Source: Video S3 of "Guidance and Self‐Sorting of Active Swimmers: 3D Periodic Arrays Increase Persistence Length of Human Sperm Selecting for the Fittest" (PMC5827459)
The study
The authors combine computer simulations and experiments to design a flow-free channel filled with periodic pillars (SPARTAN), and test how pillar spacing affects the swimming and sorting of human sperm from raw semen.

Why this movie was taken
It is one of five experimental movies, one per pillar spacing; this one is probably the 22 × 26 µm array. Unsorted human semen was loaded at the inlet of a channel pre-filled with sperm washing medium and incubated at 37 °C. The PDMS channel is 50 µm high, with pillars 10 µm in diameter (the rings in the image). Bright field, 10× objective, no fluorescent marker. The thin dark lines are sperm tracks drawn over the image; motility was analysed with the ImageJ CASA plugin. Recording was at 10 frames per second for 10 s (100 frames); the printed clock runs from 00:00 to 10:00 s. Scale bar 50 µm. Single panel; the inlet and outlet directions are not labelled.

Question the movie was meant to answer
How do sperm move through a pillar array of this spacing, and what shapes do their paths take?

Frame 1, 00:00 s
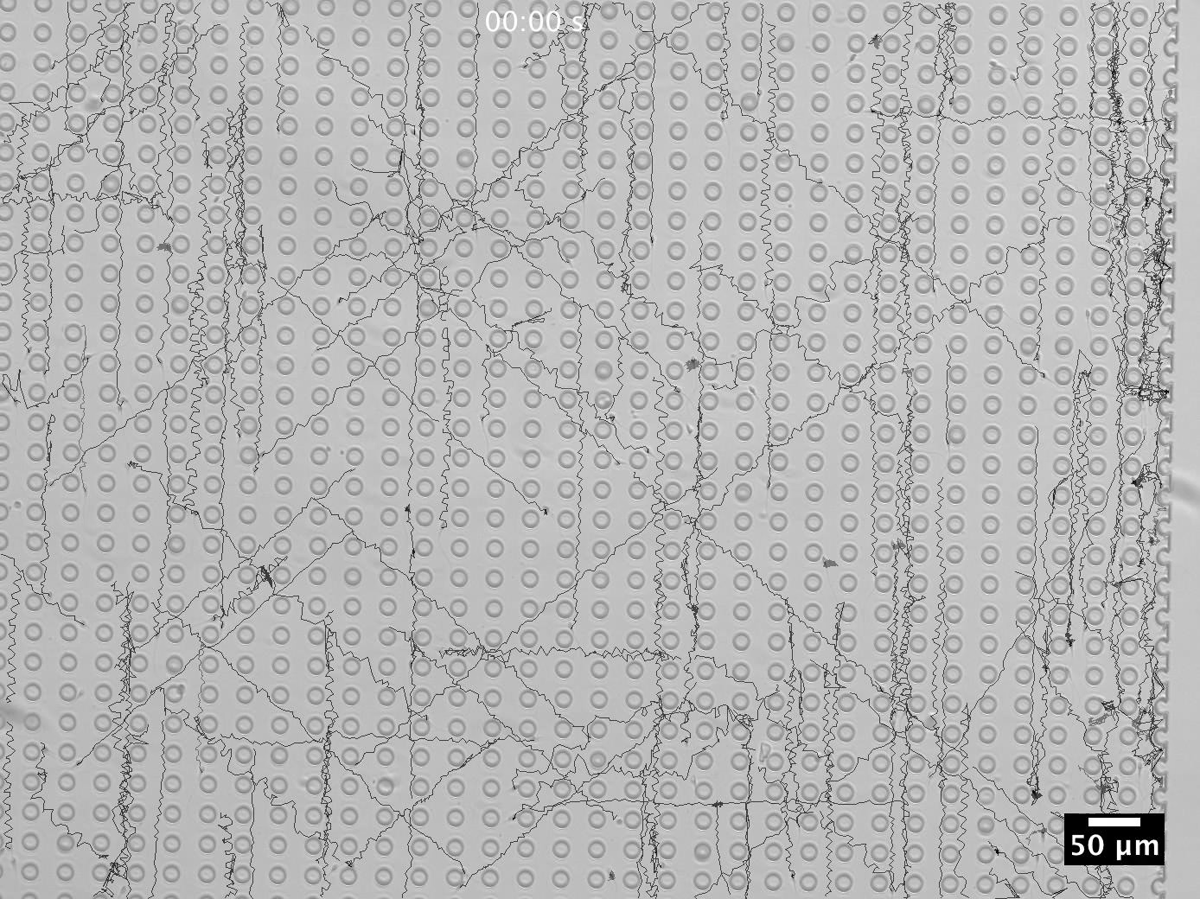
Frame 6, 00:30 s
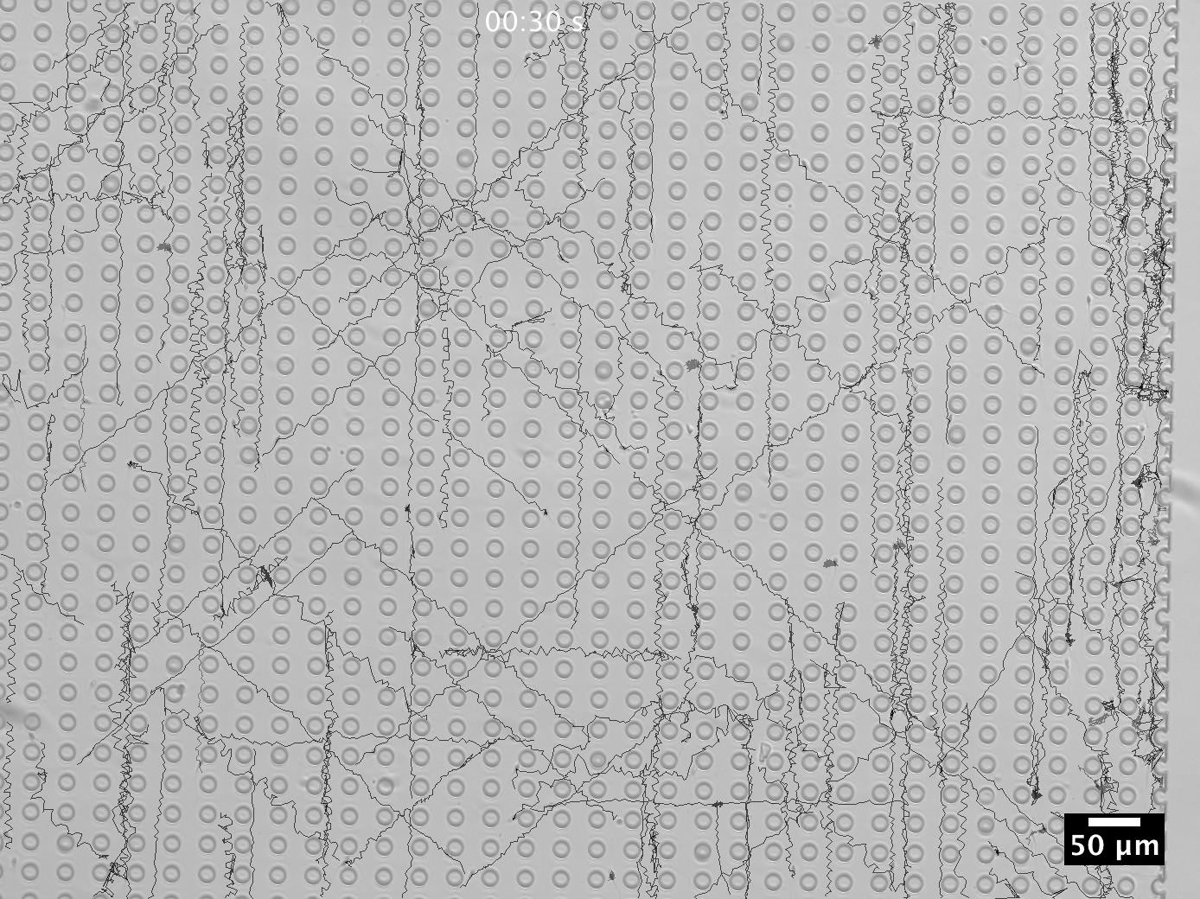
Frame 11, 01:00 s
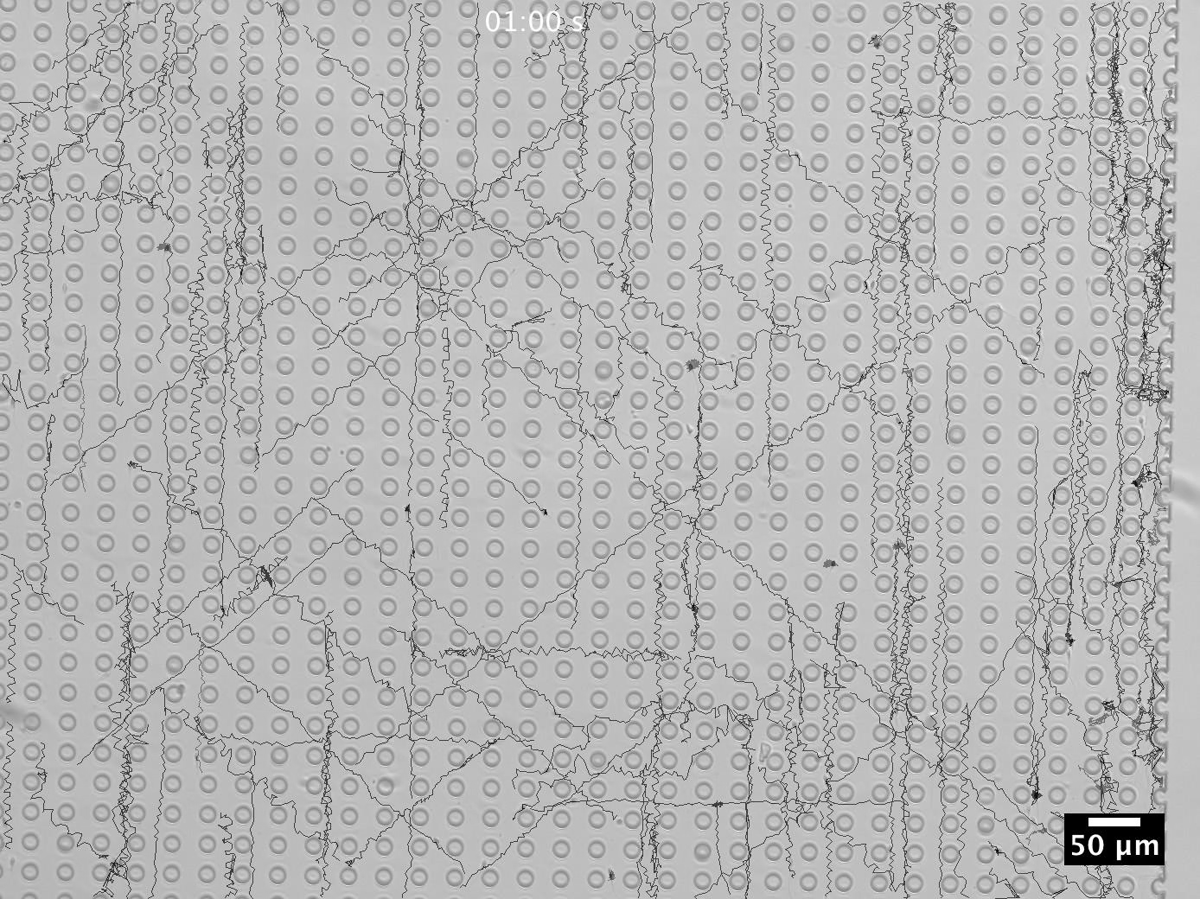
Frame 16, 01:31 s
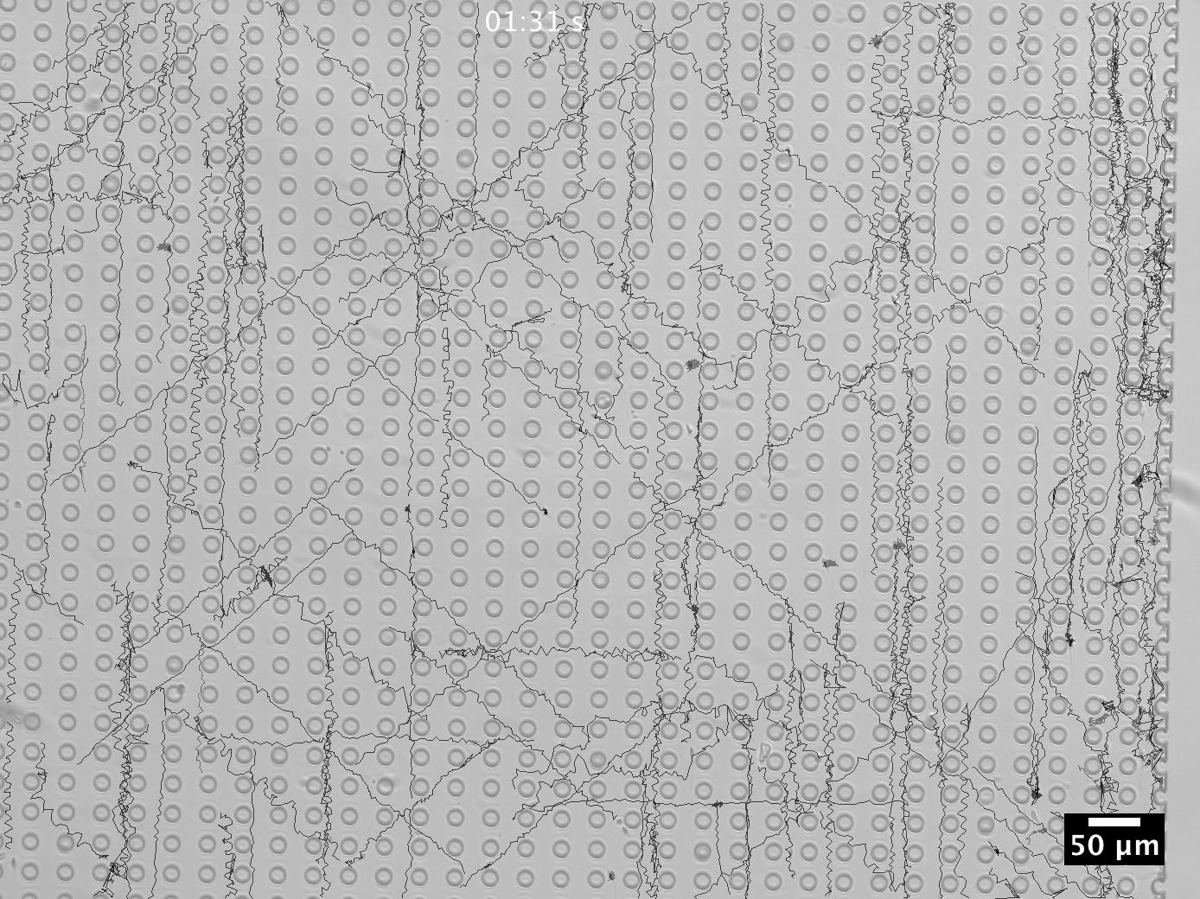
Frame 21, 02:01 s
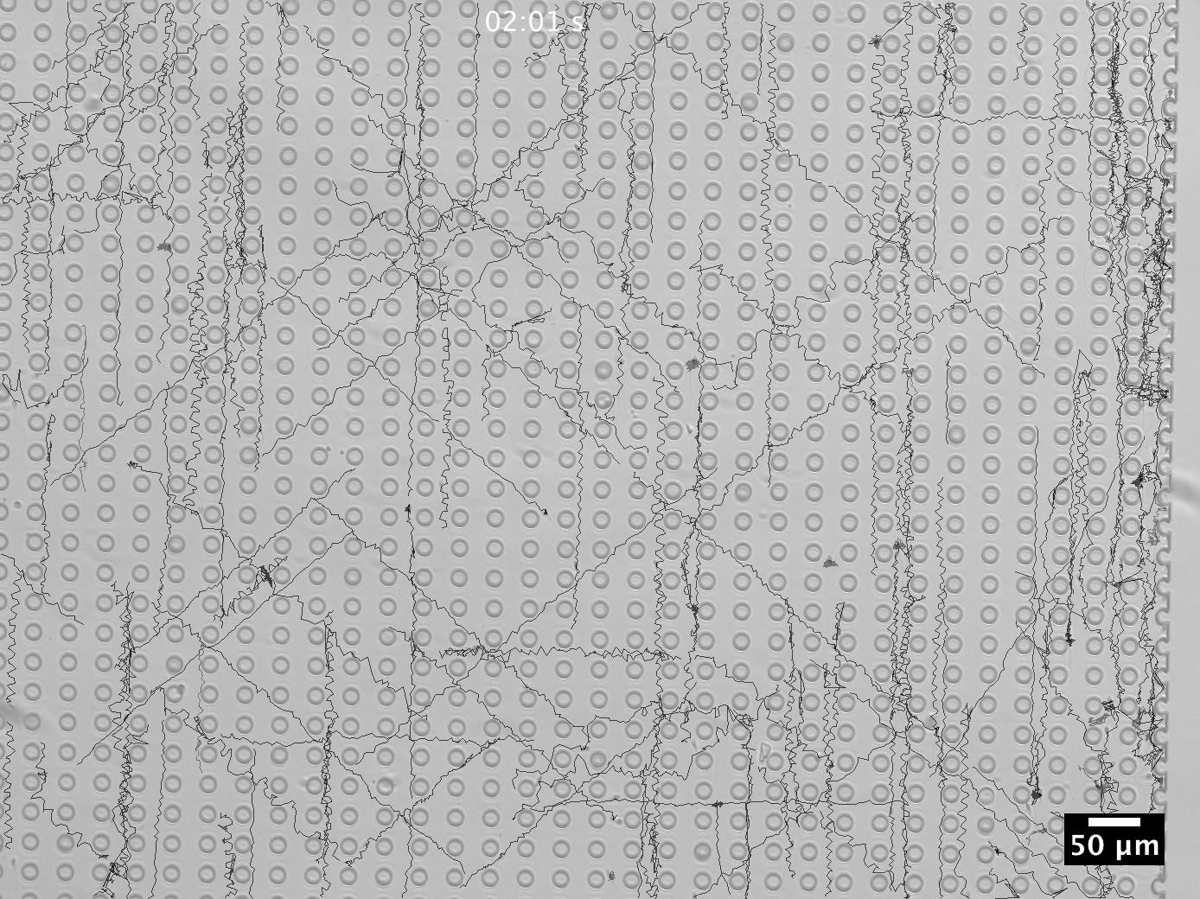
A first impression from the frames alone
Nearly all sperm advance one way along a lattice that has no preferred sense. Seen: about 95-97% of moving heads advance toward the same end of the channel throughout, and both mirror-image diagonals also lean that way. The pillar array looks the same in both directions, so the lattice can set the axis but not the sense. Inference: entry from one end followed by almost no reversals is the simplest cause. Weak flow or a seminal-plasma gradient is an alternative. If it is entry history, the array acts as a heading memory that suppresses reversal over long distances, a stronger effect than simple guidance.

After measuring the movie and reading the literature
Sperm nearly all swim one way through pillars
In this pillar-filled channel 193 of 199 tracked moving sperm headed towards the same end and none was seen turning from that direction to the opposite one, but the movie cannot tell whether this comes from entering at one end, from the pillars, or from a weak unnoticed current.

The cause cannot be settled from these files: there is no pillar-free channel, bead control, reversed loading or labelled inlet, and my tracer search had no positive control. What can be settled is the observation.

Seen: 193 of 199 moving sperm (97%) progress towards the image top, steadily in time and in every quarter of the field. Lanes are 114 to 0; mirror diagonals 31 to 1 and 36 to 0. Upward windows sum to about 20.6 mm with 0 up-to-down reversals; one down-to-up turn was recorded. The same code records reversals in s003 and s005. Polarity repeats at 98% in 2 of 4 other movies and is 77% and 66% in the other two.

Inferred: the lattice can set an axis but not a sense, so one-end entry plus persistence is the simplest account (about 45%). It has a difficulty. The paper's own 30 x 26 um lattice rules, as I ran them, reverse about once per millimetre, and polarity near 97% holds only for first arrivals. About 20 reversals would be expected in the main movie and about 8 in s006, which has the matching pitch; both show none. My windows differ from the model's, so this is a guide. The slowest quartile is also 96% up, unlike a front of fast cells. Real sperm may simply reverse less than the model, or some cue may re-align them.

A weak opposing current is the main rival (about 30%). Against it, the main movie gives a head-axis drift of 0.02 px/frame (-0.09 to 0.16), a tail-based drift of the wrong sign, and only 6 of 8 sideways tracks tilted up, median 5 degrees. In s003, where a drift is best supported, sperm did not turn upstream: 5 up-to-down turns against 1 down-to-up, and 13 versus 11 exits from sideways. For it, in s003 speed rises steadily from up- to down-going sperm, 23 of 27 sideways swimmers point above their travel, and the fitted drift is about 1 px/frame downward. s005 is noisy and partly contradictory, s001 mixed, s006 unusable. Upstream alignment in imposed shear is established, and reservoir level differences can drive it.

The source paper reports persistence and describes flow-free operation (Figs 1-3), but in what I read does not count direction, measure reversals or test flow. The one-way swimming is real; 'heading memory beyond guidance' remains untested.

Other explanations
(1) Residual counterflow with upstream alignment: about 30% as main cause in this movie; about 70% that a downward drift exists in s003. First, against it. Main: head-axis drift 0.02 px/frame (-0.09 to 0.16), tail-based +0.33 (0.19 to 0.50), the wrong sign; sideways swimmers are slowest, not intermediate (2.34 px/frame versus 2.47 lanes and 3.36 up-diagonals); only 8 sustained sideways tracks, 6 positive, median 5 deg. s003: turns are 5 up-to-down versus 1 down-to-up, and exits from sideways 13 up, 11 down (long runs 5, 8), so no restoring turn upstream was seen; stationary tails lie downstream in 1 of 4, and 0 of 1 in s005. s005: sustained sideways tilt 2 of 4 positive, median -22 deg. Polarity is lowest where drift looks strongest. For: s003 speed rises with heading from up to down (2.0, 2.8, 3.5, 4.0, 4.8 px/frame; rho -0.68); 23 of 27 sustained sideways swimmers, left- and right-going, point above their travel, median 19 deg; drift fit -0.97 tail, -0.99 head (CI within -1.18 to -0.76; about 7 um/s). s005 fit -3.3 and -3.0. s001 mixed: head -0.55 (-0.94 to -0.17), tail -0.13 (-0.47 to 0.21). s006 unusable (7 tracks) and its speed trend spans zero. Main speed-heading rho -0.20 may be lane zigzag; lane confinement can also hide drift. (2) Pillar array holding heading beyond the published model: compatible with 0 reversals in 3 of 5 movies, not separable from (1) or from real sperm differing from the model; about 15%. (3) Seminal-plasma or other gradient: about 8%, untested. (4) Tracking or overlay artefact: under 2%.

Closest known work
Nearest: PMC5827459 (source, opened): persistence of sperm in this same device. Left as new: the counted one-way polarity (193/199 here; 98% in 2 of 4 others), zero up-to-down reversals against about 20 from its lattice model, and drift-like signs in s003. PMC4031982 (opened, passages): human and bull sperm swim upstream at imposed shear 0.2-9 per s; same mechanism as the flow rival, no pillars. PMC4804285 (opened, passages): passive human sperm rheotaxis; no pillars. PMC13723625 (opened, passages): reservoir volume difference drives flow and sperm go upstream; deliberate flow in parallel channels, whereas here a current is only inferred. PMC7299960 (abstract only): preferential directions from cell-cell interactions in rectangular channels at high concentration; not tested here.

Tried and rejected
Residual correlation for drifting debris found only static and lattice peaks in all five movies; it had no positive control, so it shows nothing about flow. Short-window crab angles in the main movie were dropped as biased by velocity noise; only sustained runs kept. Near-stationary segments facing up (main 20 tracks, s003 10 tracks) fit both entry and flow; whole stationary heads are few and mixed (tail below: main 4/5, s003 1/4, s005 0/1). A backward-moving sperm in s005 could not be called passive. Fast down-goers in s005 are fainter than up-goers (25.1 versus 28.9, p 0.0009), hinting at another depth, but s003 does not repeat it (29.2 versus 28.0, p 0.07). A claim that square lattices are less polar was dropped: position, time and flow are uncontrolled.

